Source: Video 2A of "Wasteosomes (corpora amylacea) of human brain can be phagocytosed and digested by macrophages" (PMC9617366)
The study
The authors ask how macrophages respond to wasteosomes (corpora amylacea), granular bodies of the ageing human brain made of glucose polymers that hold waste substances and are released into the cerebrospinal fluid (CSF). They purify wasteosomes from human CSF collected post-mortem and add them to macrophages derived from the human THP-1 cell line by PMA treatment.

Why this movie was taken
It belongs to the first set of time-lapse experiments. Macrophages are stained with the vital tracer CFDA-SE (green). Wasteosomes are stained before addition with rhodamine-labelled concanavalin A (red), a lectin that binds their sugars; the red label is therefore an added protein. Where red and green overlap, the image looks yellow or orange. Single panel, live confocal imaging, 40x oil objective, 37 °C with CO2. One image about every 2 min; the printed clock runs from 28 to 846 min. No scale bar is visible in the supplied frames.

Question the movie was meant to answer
How do the macrophages and the wasteosome behave towards each other over time, and what happens to the red label?

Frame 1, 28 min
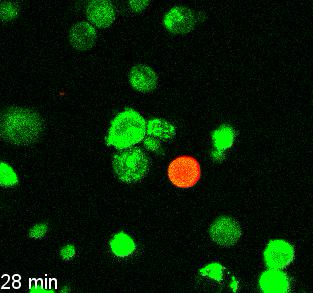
The system is a meeting between phagocytes and a particle almost as large as they are. THP-1 cells pushed by PMA into a macrophage-like state normally adhere, crawl, probe with actin-driven protrusions, and engulf what their receptors recognise. Esterases inside them cleave CFDA-SE, which then couples to intracellular proteins, so the tracer marks cell bodies. The wasteosome is a polyglucosan body, and its sugars hold the rhodamine-concanavalin A. Macrophage lectin receptors could bind its glycans, but the added lectin might also bridge it to glycoproteins on the cells. The experiment asks whether cells find it, adhere and engulf it, and whether the lectin stays put or is stripped off and taken into cells.

At 28 min the wasteosome is intact and free: a smooth, evenly labelled sphere, with a dark gap between it and the nearby macrophage cluster. It already gives some signal in the tracer channel without visible contact, probably autofluorescence or bleed-through, so overlap alone will not prove uptake. Most macrophages are rounded, with few visible protrusions, suggesting little spreading in this optical plane; their uneven brightness may reflect dye loading or focal height. No macrophage contains obvious lectin label, giving a clean baseline for any later transfer.

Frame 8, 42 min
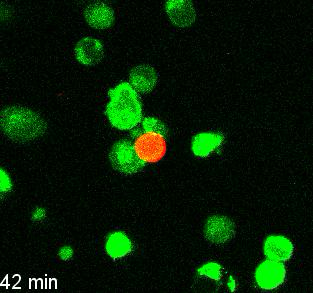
The macrophages have made contact with the wasteosome, starting the capture phase. The body cannot move itself, yet it travelled more than its own diameter into the cluster while the macrophage it reached barely shifted. It abutted that cell by about 36 min, then overlapped it and, by 40 min, the smaller granular neighbour. Its displacement exceeds that of most surrounding cells, so whole-field drift does not explain it. Probably actin-rich processes too thin or tracer-poor to see reeled it in; local flow followed by sticking remains possible, and the added lectin could help adhesion.

The granular cell became more compact as contact formed, perhaps by contracting against its target. The brightest cells push out and withdraw lobes within minutes, so the resting look at 28 min understated their activity.

This is attachment, not engulfment: no cell body encloses the wasteosome, and overlap may reflect stacking in depth. It remains spherical and evenly labelled, with no clear lectin transfer.

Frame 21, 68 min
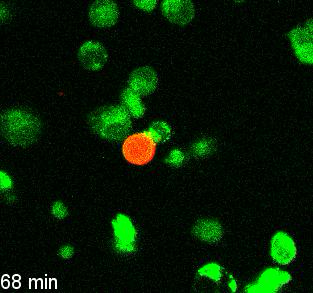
The small granular macrophage has become the wasteosome's main partner, while the larger one has largely let go. The granular cell gathers from a diffuse patch into a compact body by about 56 min, then keeps a tracer-rich wedge pressed against the wasteosome as the pair shifts together. This persistence favours real adhesion over chance stacking, probably receptor clustering and local actin assembly, perhaps aided by the added lectin. The larger macrophage slides away until at most their edges touch, so its earlier overlap was weak adhesion or stacking in depth, not firm capture.

On the opposite side, a bright macrophage alternates between one body and two, with a lobe now near the wasteosome. It is probably one cell probing through an out-of-plane bridge, but contact is not visible.

The wasteosome remains round, labelled and unengulfed. The mixed signal at the granular cell's contact does not establish lectin transfer; a labelled fleck nearby at 60 min was transient and probably floating, since another appeared far away at 46 min.

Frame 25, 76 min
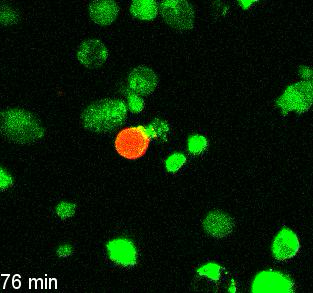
The wasteosome is now probably held from two sides. It shifts about a quarter of its diameter in the same direction as the larger macrophage and by a similar distance, while the granular macrophage barely moves. Local flow is possible, but nearby cells do not share the shift, so a thin or out-of-plane attachment to the larger cell may remain, although a dark gap separates the two in this plane by 74-76 min.

The granular macrophage keeps its grip. Its tracer-rich wedge is drawn into a narrower bridge as its body turns dimmer and patchier, as expected of an adhesion under tension, though a focal change could contribute. Mixed signal bulges slightly from the sphere at this contact; this could be a process over the surface or lectin-labelled material starting to be pulled away. Engulfment is not visible.

The bright macrophage farther off still shows two bodies. Both brighten between 68 and 76 min, as expected if they rise into the focal plane, and the nearer one stays close to the wasteosome without touching it, so this cell or pair is still probing rather than retreating.

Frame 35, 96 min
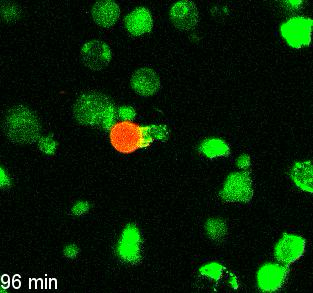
The wasteosome's attachment is becoming a pulling contact, with signs that its labelled surface is being drawn toward the granular macrophage. That cell stays almost in place while the body shifts about a quarter of its diameter away, and the mixed-signal zone between them grows from a small bulge into a broad, streaky cap. Strong adhesion under tension, perhaps actin-driven, could be peeling off lectin-labelled material; processes overlapping the body remain an alternative, and removal of its glucan is not shown.

On the other side, a tracer-rich patch over the larger macrophage comes to meet the wasteosome by 94-96 min; it may be a lobe of that cell or a second cell lying across it. A small rounded cell or lobe also reaches the sphere's edge. This supports multi-sided contact, but none encloses the body, which stays round.

The bright two-bodied macrophage now retreats: its near lobe fades by 80-82 min, reappears at 84 min, then draws in as a faint trail, and the cell moves away. Another macrophage crawls about three wasteosome diameters, trailing a rear lobe, first approaching and then turning aside, so obvious homing is not seen.

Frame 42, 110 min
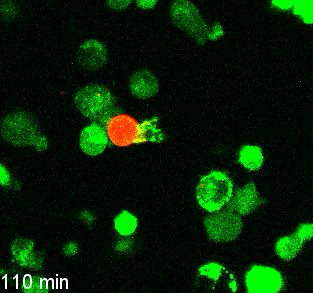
The wasteosome is gaining a closer partner, and lectin-labelled material may be starting to enter macrophages. The tracer-rich body at the larger macrophage's edge proves to be a separate cell: by 106 min it lies apart as a rounded body, and it then presses against the wasteosome. The small body at the wasteosome's edge slips between it and the larger macrophage and fades.

From 102 min a lectin-labelled punctum persists over the larger macrophage, consistent with a vesicle, though surface attachment is possible. Its source is uncertain: a bright-rimmed macrophage crawling in from outside the field also shows a punctum by 108 min without visibly touching the wasteosome, so free lectin or debris could supply both.

The granular cell stays attached but opens into a lacy, speckled network, with mixed signal now reaching its granules. This favours pulled-off lectin, although membrane ruffling or cell damage could explain the texture. The wasteosome remains round and strongly labelled, with no visible engulfment.

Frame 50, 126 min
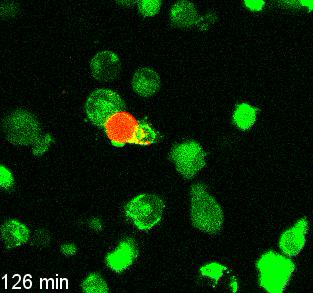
The granular macrophage is keeping hold of the wasteosome and probably accumulating lectin from its surface. Its lacy extension forms a tapering cone, then gathers by 126 min into a more compact, ring-like body. This reorganisation favours active cytoskeletal remodelling over terminal damage, without excluding injury. Mixed signal now runs from the contact along one flank, with lectin-rich flecks at the far end. That fits pulled-off or internalised lectin, though one plane cannot separate vesicles from label on the cell surface.

The rounded partner collapses from a whole body to small lobes between 112 and 116 min; one lobe stays at the wasteosome's edge. The cell probably slid above or below the focal plane. The larger macrophage meanwhile closes in and presses directly on the sphere.

The bright-rimmed macrophage crawls past without contact, its punctum recurring on the same margin at 114, 118 and 122 min, as expected of attached or internal cargo moving in and out of the plane. Another macrophage pulls away from its neighbour, leaving a gap in this plane, and approaches, too briefly to show homing. The wasteosome remains round, strongly labelled and not visibly engulfed.

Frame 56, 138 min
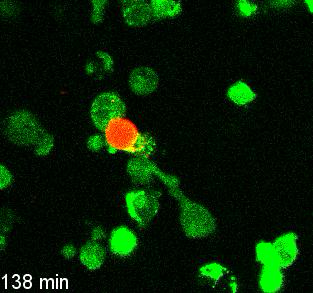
A new macrophage has joined the group holding the wasteosome, mainly through the granular cell. The approaching cell travels over one wasteosome diameter, meets the granular cell's far end by about 132 min, overlaps its speckles, then slides past them. Continued approach makes attraction more plausible, but one encounter does not prove homing. Its pear-shaped former neighbour draws out a neck, and by 136 min a continuous tether joins the two, probably an adhesion stretched as one cell crawls and earlier lying out of plane, though a process reaching forward is possible.

The granular cell's compact ring loosens into speckles again. Its distal lectin flecks weaken after 130 min, yet the newcomer shows no clear label, so transfer is unproven. The bright-rimmed macrophage shows its lectin-labelled spot again at 132–134 min, perhaps a vesicle crossing the focal plane, while its tracer gathers to one side.

The larger macrophage keeps contact and its punctum. A small rounded profile reappears beside the edge lobe, fitting a partner partly out of plane. The wasteosome remains round and unengulfed.

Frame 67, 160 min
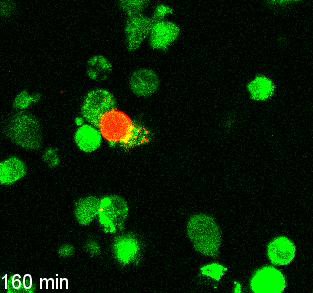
The granular macrophage now carries discrete lectin-labelled puncta through its cone, especially at the end away from the wasteosome, while a mixed-signal crescent persists at the contact. Their return after the earlier weakening favours continuing transfer, probably by pulling lectin off and internalising it, though one plane cannot exclude label on the cell surface. The wasteosome, granular cell and larger macrophage shift together by about a third of the sphere's diameter while a nearby round cell stays put, supporting mechanical coupling.

The rounded partner grows from a dim profile into a bright sphere against the wasteosome by 148–152 min, probably rising into focus. The newcomer's stay is short: its tether thins, beads and breaks by 144 min, the pear-shaped cell rounds up, and the newcomer, after lying against the bright-rimmed macrophage, fades from view by 152 min. A labelled fleck at its edge beside the wasteosome at 148–150 min is too brief to prove uptake.

The bright-rimmed macrophage shows its punctum at 140, 146 and 160 min, consistent with a vesicle crossing the plane. The wasteosome remains round, strongly labelled and unengulfed.

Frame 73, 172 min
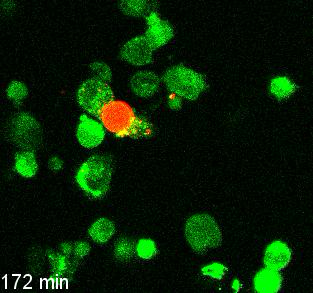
A macrophage is probably carrying lectin away from the capture site. A lobe appears behind the granular cell at 162 min, swells into a full body by 166 min, then crawls off, trailing a narrow rear lobe with a bright lectin-labelled fleck. The fleck is visible near the wasteosome's edge at 168 min and travels with the lobe through 172 min, so a chance floating particle is less likely. The cell probably rose from above or below the focal plane and may be the newcomer that vanished earlier. Whether the fleck is inside it or stuck to its surface, and whether it came directly from the wasteosome, remains unresolved.

The granular cell keeps its mixed-signal contact and distal puncta, and the larger macrophage now shows several puncta, including near its contact. The bright-rimmed macrophage's punctum recurs within its bright side as it leaves its neighbour and crawls toward the group, strengthening the vesicle reading.

The wasteosome again shifts with its partners, still round, strongly labelled and unengulfed: label is spreading among cells without visible loss of the body.

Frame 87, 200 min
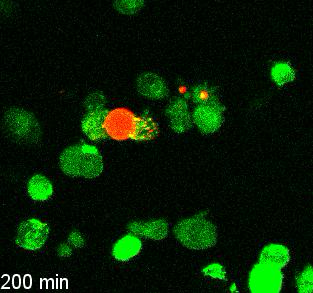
Lectin handling is continuing at the wasteosome while its looser partners turn over. The granular macrophage keeps its contact and fans out, with lectin-rich puncta forming rows through its body by 200 min, as expected if pulled-off label is distributed into vesicles or membrane folds. The larger macrophage becomes more compact and presses against the opposite side, with mixed signal at its contact.

The rounded partner lets go by about 186 min, spreads and dims but keeps a tracer-rich cap facing the wasteosome, perhaps a residual polarised protrusion. The bright-rimmed macrophage meets that partner at 176 min, then turns back and leaves, its punctum visible in its bright side at 182 min.

The lectin-carrying macrophage's departure was not sustained: it joins two cells and returns with them toward the granular cell. A spot beside it at 186 min overlaps it from 190 min, suggesting capture, while a second lies mostly outside cells; free debris could therefore supply some label. The wasteosome remains round and unengulfed.

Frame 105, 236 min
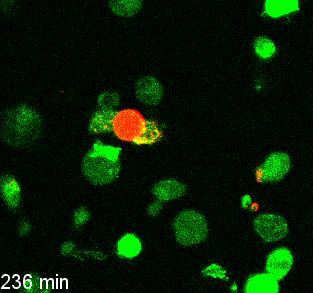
Lectin-labelled material is being carried well away from the wasteosome and divided among cells, while the body stays held by its partners. The trio's return toward the granular cell was brief: the group crawls off by several wasteosome diameters, with label beside a small tracer-positive lobe at its rear. That label stays with the lobe while separate flecks appear elsewhere at 210–214 and 220 min, one of them close to the granular cell, so loose lectin-labelled debris is also passing through and could be picked up. By 230 min label clumps between the lobe and a macrophage; by 236 min they are apart, each with some label. This fits cargo swept to a trailing edge and split as a rear process breaks, but it may be surface-bound rather than in vesicles.

The granular cell keeps its mixed-signal contact and puncta, and puncta become clearer in the larger macrophage, favouring transfer on both sides. Both move with the wasteosome by about a quarter of its diameter. The rounded partner's cap grows into a broad, angular lobe facing it, probably a ruffling protrusion, though an overlapping cell is possible. The wasteosome remains round, strongly labelled and unengulfed.

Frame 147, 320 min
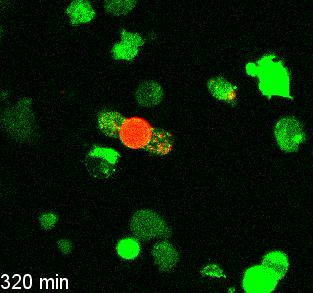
Lectin-labelled material is now being sorted into puncta inside both macrophages gripping the wasteosome. In the granular cell, the mixed-signal crescent at the contact holds until about 280 min and then shrinks by roughly half or more by 310–320 min, while lectin-rich puncta in the rest of its body persist. The larger macrophage and the profile beside it resolve into one compact, speckled body. This favours endocytosis of pulled-off label, with slower new stripping or emptying of the contact zone, though one plane cannot exclude surface patches.

The distant lectin carrier crawls off and then turns back toward the wasteosome's side, and its label shifts from one flank to another so that it stays at the rear. Surface-bound cargo swept to a uropod fits, but puncta within the body suggest some is internal. The other share of the split label, on its small lobe, comes up against another macrophage by 240–250 min. From 308 to 316 min a very bright macrophage, itself without lectin signal, presses against the carrier and then draws back.

The rounded partner's body darkens to a few bright spots while its cap stays bright, making two overlapping cells, or a focal change, more plausible than a single protrusion. Two unlabelled macrophages approach the group, then turn away. The wasteosome remains round, strongly labelled and unengulfed.

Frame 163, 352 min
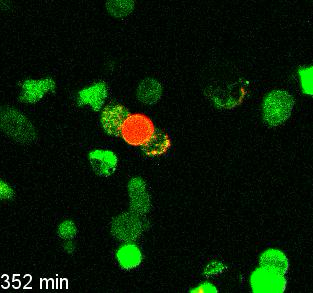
The distant lectin carrier is probably swelling and losing its cytoplasm. Between 320 and 326 min, minutes after the very bright macrophage pressed on it, it goes from a compact, bright body to a much wider, dim one, and by 352 min its tracer survives only in patches along one side. CFDA-SE is bound to proteins, so leakage after membrane failure would fit lytic death; abrupt flattening or a focal change could mimic it. Its lectin stays as an arc at the rim, favouring surface or cortical label there over free vesicles.

The very bright macrophage touches this cell again at 326–330 min, then leaves. A mixed-signal spot stands out within it at 328 min, during the contact, and again at 346 min, where none was seen before. The spot is real lectin signal rather than spill-over, because equally bright cells show none. This makes pick-up from the carrier plausible, though a labelled macrophage entering elsewhere shows other sources exist.

At the wasteosome, the granular cell's puncta gather along its far edge around a darker interior, while the larger macrophage rounds up, finely speckled. An unlabelled macrophage crawls to that larger cell's edge by 346–352 min; its companion veers away. The wasteosome remains round, strongly labelled and unengulfed.

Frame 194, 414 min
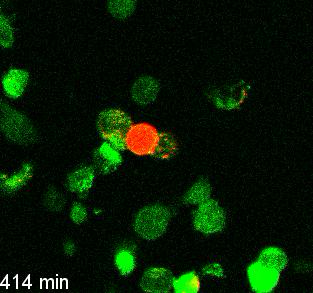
The macrophages are rebuilding their hold on the wasteosome, while the lectin they already carry is redistributed. The larger macrophage swells slightly, and by 384–394 min its puncta shift from throughout the body toward its rim, leaving a darker centre; vesicles displaced by a vacuole or nucleus, surface label, or a changed optical section could explain this. By 404 min it extends a lobe toward the capped partner, and by 414 min a tracer-rich bridge links the partner's cap, that cell and the wasteosome's edge, probably a renewed actin-driven contact. The granular cell stays attached but dims and shows fewer puncta, perhaps by moving out of plane.

Visitors remain transient: a macrophage stretches up near the granular cell at 372 min, then withdraws. Another reaches the capped partner by 414 min, while a labelled macrophage enters elsewhere, its label's source unknown.

The distant lectin carrier barely changes for an hour, its labelled rim still in place, which strengthens the case for death. The wasteosome shifts but remains round, strongly labelled and unengulfed.

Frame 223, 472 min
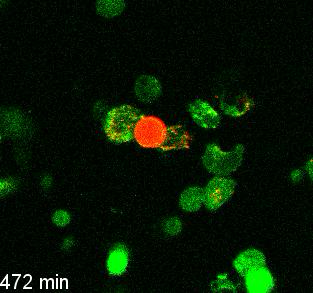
The larger macrophage is keeping its hold on the wasteosome while neighbours tug and leave. The bridge to the capped partner was brief: by 424 min that cell has pulled away. By 434 min the larger macrophage is stretched away from the sphere toward a bright lobe at its far side, probably the same partner, then rounds up with puncta around a darker centre. The sphere barely follows this pull, implying firm anchorage. The granular cell keeps contact and extends again, lectin-rich at its far end.

Below the group, a labelled macrophage crawls several cell diameters toward it. Its puncta stay clustered within its body rather than trailing at the rear, favouring endocytosed lectin in vesicles. A cell ahead of it turns from rounded to cup-shaped by 472 min; the hollow holds nothing visible, so this may be simple bending or wrapping of something unlabelled.

Another macrophage reaches the probably dying lectin carrier by 462 min, which then shifts slightly; scavenging is possible, but engulfment is not seen. The wasteosome remains round, strongly labelled and unengulfed.

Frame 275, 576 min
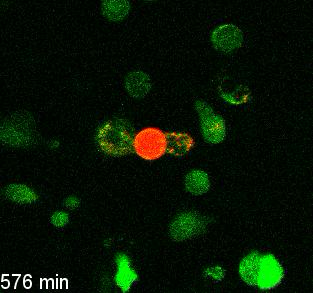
The wasteosome and its two partners remain one mechanically coupled unit that passing macrophages can tug. The visitor that had reached the lectin carrier crawls on and touches the sphere beside the granular cell at 478–482 min; the sphere moves toward it by about a fifth of its diameter beyond the small shift of a nearby round cell, then drops back as it leaves at 484 min, without visible label. The contact is brief, yet a transient adhesion could explain the pull. Over the interval the trio shifts by up to about half the sphere's diameter.

The larger macrophage's tracer dims by about a third around a widening dark centre until 564 min, then levels off, and lectin-labelled puncta persist mainly along its far rim. A vacuole, thinning or a focal change could explain this; it lacks the distant carrier's abrupt swelling and keeps its grip. The granular cell alternates between compact and extended forms, its lectin-rich network still attached.

The labelled macrophage comes close to the granular cell by 506 min but lingers without visible attachment, reversing direction and briefly touching its former companion at 558 min. Its puncta stay clustered within the body as it changes shape, strengthening the vesicle reading.

The cup-shaped cell rounds up by 490 min and crawls away, favouring bending over engulfment. Visitors leave the probably dead lectin carrier without visibly clearing it. The wasteosome remains round, strongly labelled and unengulfed.

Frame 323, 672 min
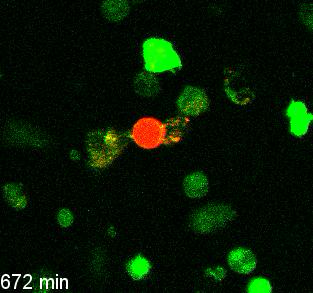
The larger macrophage is pulling on the wasteosome again and again. It stretches away by 608-624 min, gathers back against the sphere by 640-656 min, then draws out again, leaving a thin neck at 672 min. Such reversible stretching points to a living cytoskeleton and durable adhesion. Its dark centre fills with mixed signal, which fits moving vesicles or a changed optical section better than steady leakage.

The labelled macrophage now presses against the granular cell's far end from about 590 min and stays at or near it, changing shape. Between 590 and 602 min the granular cell is drawn out toward it into a long, lectin-speckled extension that ends along its side, so the two probably adhere and pull on each other. Its clustered puncta spread through the side facing the group, suggesting vesicle redistribution; fresh uptake there is possible but unproven. The granular cell keeps its grip on the sphere, its lectin later mainly along two flanks.

A very bright macrophage crawls in, carries a mixed-signal spot at 640-656 min, and reaches a round neighbour by 672 min. The probably dead carrier stays put. The wasteosome shifts by about a third of its diameter, still round, strongly labelled and unengulfed.

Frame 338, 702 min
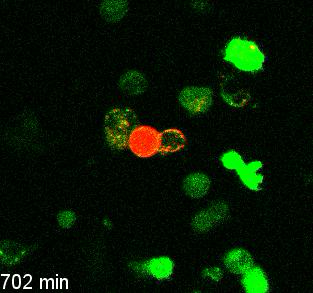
The two macrophages keep their hold on the wasteosome, but the granular cell is reorganising. Its speckled network rounds up, partly rimmed with lectin at 696 min, speckled again at 698–700 min, and at 702 min lined by a nearly continuous lectin rim around a dark, tracer-poor interior. Label on the plasma membrane or in the cortex fits that single view better than scattered vesicles. Such quick alternation, without swelling, looks like remodelling or a changing optical section rather than membrane failure.

The larger macrophage retracts its neck by 688–692 min and swings around the sphere, puncta spread through its body. The wasteosome shifts by about a third of its diameter as it does so, consistent with continued traction.

The labelled macrophage separates from the granular cell after 678 min, reaches back to its edge at 698–700 min and withdraws again, keeping its clustered puncta, as expected of internalised cargo. A very bright macrophage carries its mixed-signal spot away as it crawls, supporting uptake; equally bright cells show no such signal. Another touches the dead carrier at 690–692 min and leaves without clearing it. The wasteosome remains round, strongly labelled and unengulfed.

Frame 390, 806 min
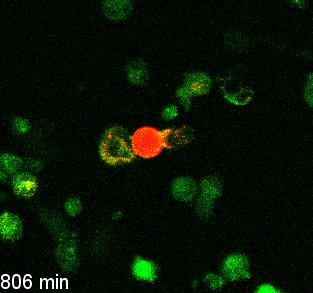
The granular macrophage keeps remodelling, so membrane failure is unlikely. Its lectin-lined rim opens by 704 min and is speckled by 708 min without the cell swelling, and by 806 min it draws out into a cone, mixed signal concentrated at its neck on the wasteosome. That fits adhesion under tension, though its fading far end may be leaving the focal plane.

The larger macrophage swings back and forth around the sphere, its puncta gathering around dark centres that change shape. This suggests shifting vacuoles or a nucleus and a working cytoskeleton rather than progressive leakage. The wasteosome shifts by about a quarter of its diameter while the dead carrier stays fixed, consistent with local traction.

Very bright macrophages, without lectin signal, probe the group briefly. One puts a lobe against the granular cell at 716–718 min; one meets the larger macrophage at 790–794 min, then slips beneath the sphere as fragments that fade by 804 min, probably leaving the plane. Contact alone therefore does not ensure lasting capture.

The labelled macrophage reaches toward the granular cell at 720 min, withdraws, and keeps its clustered puncta, supporting internal cargo. A strongly labelled macrophage appears farther away by 806 min, its label's source unknown. The wasteosome remains round, strongly labelled and unengulfed.

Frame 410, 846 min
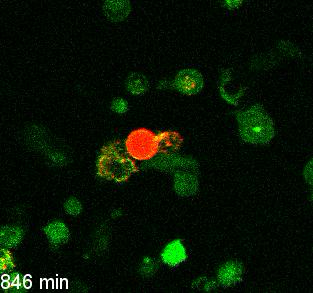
The two long-term partners still grip the wasteosome, but one vertical slice never shows them engulfing it. The larger macrophage swings through a sixth of a turn around the sphere, one way by 812–820 min and back past its starting place by 840–846 min, while the granular cell's cone contracts by 812 min and remains bound by a lectin-rich neck. The sphere shifts by about half its diameter by 834 min and partly returns while a nearby cell stays still, consistent with traction.

A very bright macrophage touches the sphere at 818–822 min, backs off, and by 830 min extends a lobe to its edge again, without clear label, so brief contact does not necessarily transfer lectin. Another approaches from 832 min and extends an unlabelled lobe beneath the sphere by 846 min, perhaps new probing.

A macrophage reaches the probably dead carrier by 830–832 min; the carrier's rim is then drawn toward it, and lectin flecks remain until 844 min. The macrophage shows lectin spots during contact, but already had one at 816–818 min, so tugging is supported and scavenging is not proven.

Overall, capture was durable and lectin-labelled material probably passed into macrophages, but the wasteosome stays round and strongly labelled. Lectin movement alone does not show removal of its glucan.

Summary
PMA-treated THP-1 macrophages find, grip and probe a wasteosome as wide as a cell body, and probably strip concanavalin A from its surface. The body is free at 28 min and reaches the cluster by 36–42 min, perhaps reeled in by unseen processes. A small granular macrophage becomes its main partner by 68 min. Mixed signal caps their contact by 96 min, and lectin-rich puncta cross that cell by 160–200 min. A larger macrophage holds the other side, with puncta clear by 236–320 min, though cell exchange during earlier crowding is possible. Other macrophages touch the group and leave. Some carry lectin away from about 172 min, and it divides between cells at 230–236 min. Until 846 min the two partners stretch, contract and move with the sphere, which fits adhesion under actin-driven traction. The sphere keeps its diameter and outline, so its glucan core shows no visible loss in this plane; its label is at the top of the display range throughout, so a modest loss of lectin would not show.

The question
The movie answers partly. It clearly shows capture and durable adhesion: the body is free at 28 min, held at 110 min and still held at 846 min. The wasteosome is passive; macrophages move it and change shape around it, and it is never visibly engulfed. Lectin label appears in its partners as puncta (200, 472 min) and in roaming cells (472, 846 min). Very bright macrophages without spots give almost no lectin signal, so these puncta are not tracer spill-over. Stripping followed by endocytosis is the likeliest route. A single plane cannot separate vesicles from surface label, and free flecks (182, 212, 220 min) could supply some. Concanavalin A binds glucose and mannose residues [PMC8273382] and may bridge body and cell. In the paper's companion movie of a body labelled with a protein dye instead of lectin, macrophages touch it but it often lies free, which hints that the lectin strengthens adhesion; one body per condition cannot settle this, nor whether wasteosome material moves with the lectin.

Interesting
1. The partners pull for about 13 hours without enclosing the body, and label leaves piecemeal. This could be stalled phagocytosis combined with trogocytosis-like nibbling. A much smaller lectin-coated body does end up inside a macrophage in a companion movie, and stiff targets favour phagocytosis over nibbling in antibody-coated cells [PMC12716991], so size may be the limit here. Adhesion is highly certain, nibbling moderately. Test with z-stacks, an actin reporter, actin inhibitors, wasteosomes of different sizes, and separate labels for glucan and lectin.

2. Lectin cargo behaves in two ways: it trails at the rear of one carrier (172–320 min) and stays clustered within another (472–806 min). This could separate surface-bound from endocytosed label. The split at 230–236 min, and a spot that appears in a very bright macrophage while it touches the carrier (328 min), could pass cargo between cells. Confidence is moderate for the two patterns, low for transfer. Test with surface quenching or methyl-mannoside washing, LysoTracker, and co-culture with differently dyed macrophages.

3. One lectin carrier swells and dims abruptly at 320–326 min, minutes after a very bright macrophage pressed on it (308–316 min), then hardly moves for hours. This suggests lytic death, possibly from lectin, cargo, contact or phototoxicity. Confidence is moderate for death, low for cause. Test with propidium iodide, LDH release, caspase-1 or gasdermin inhibition, and lectin-only and light-only controls.

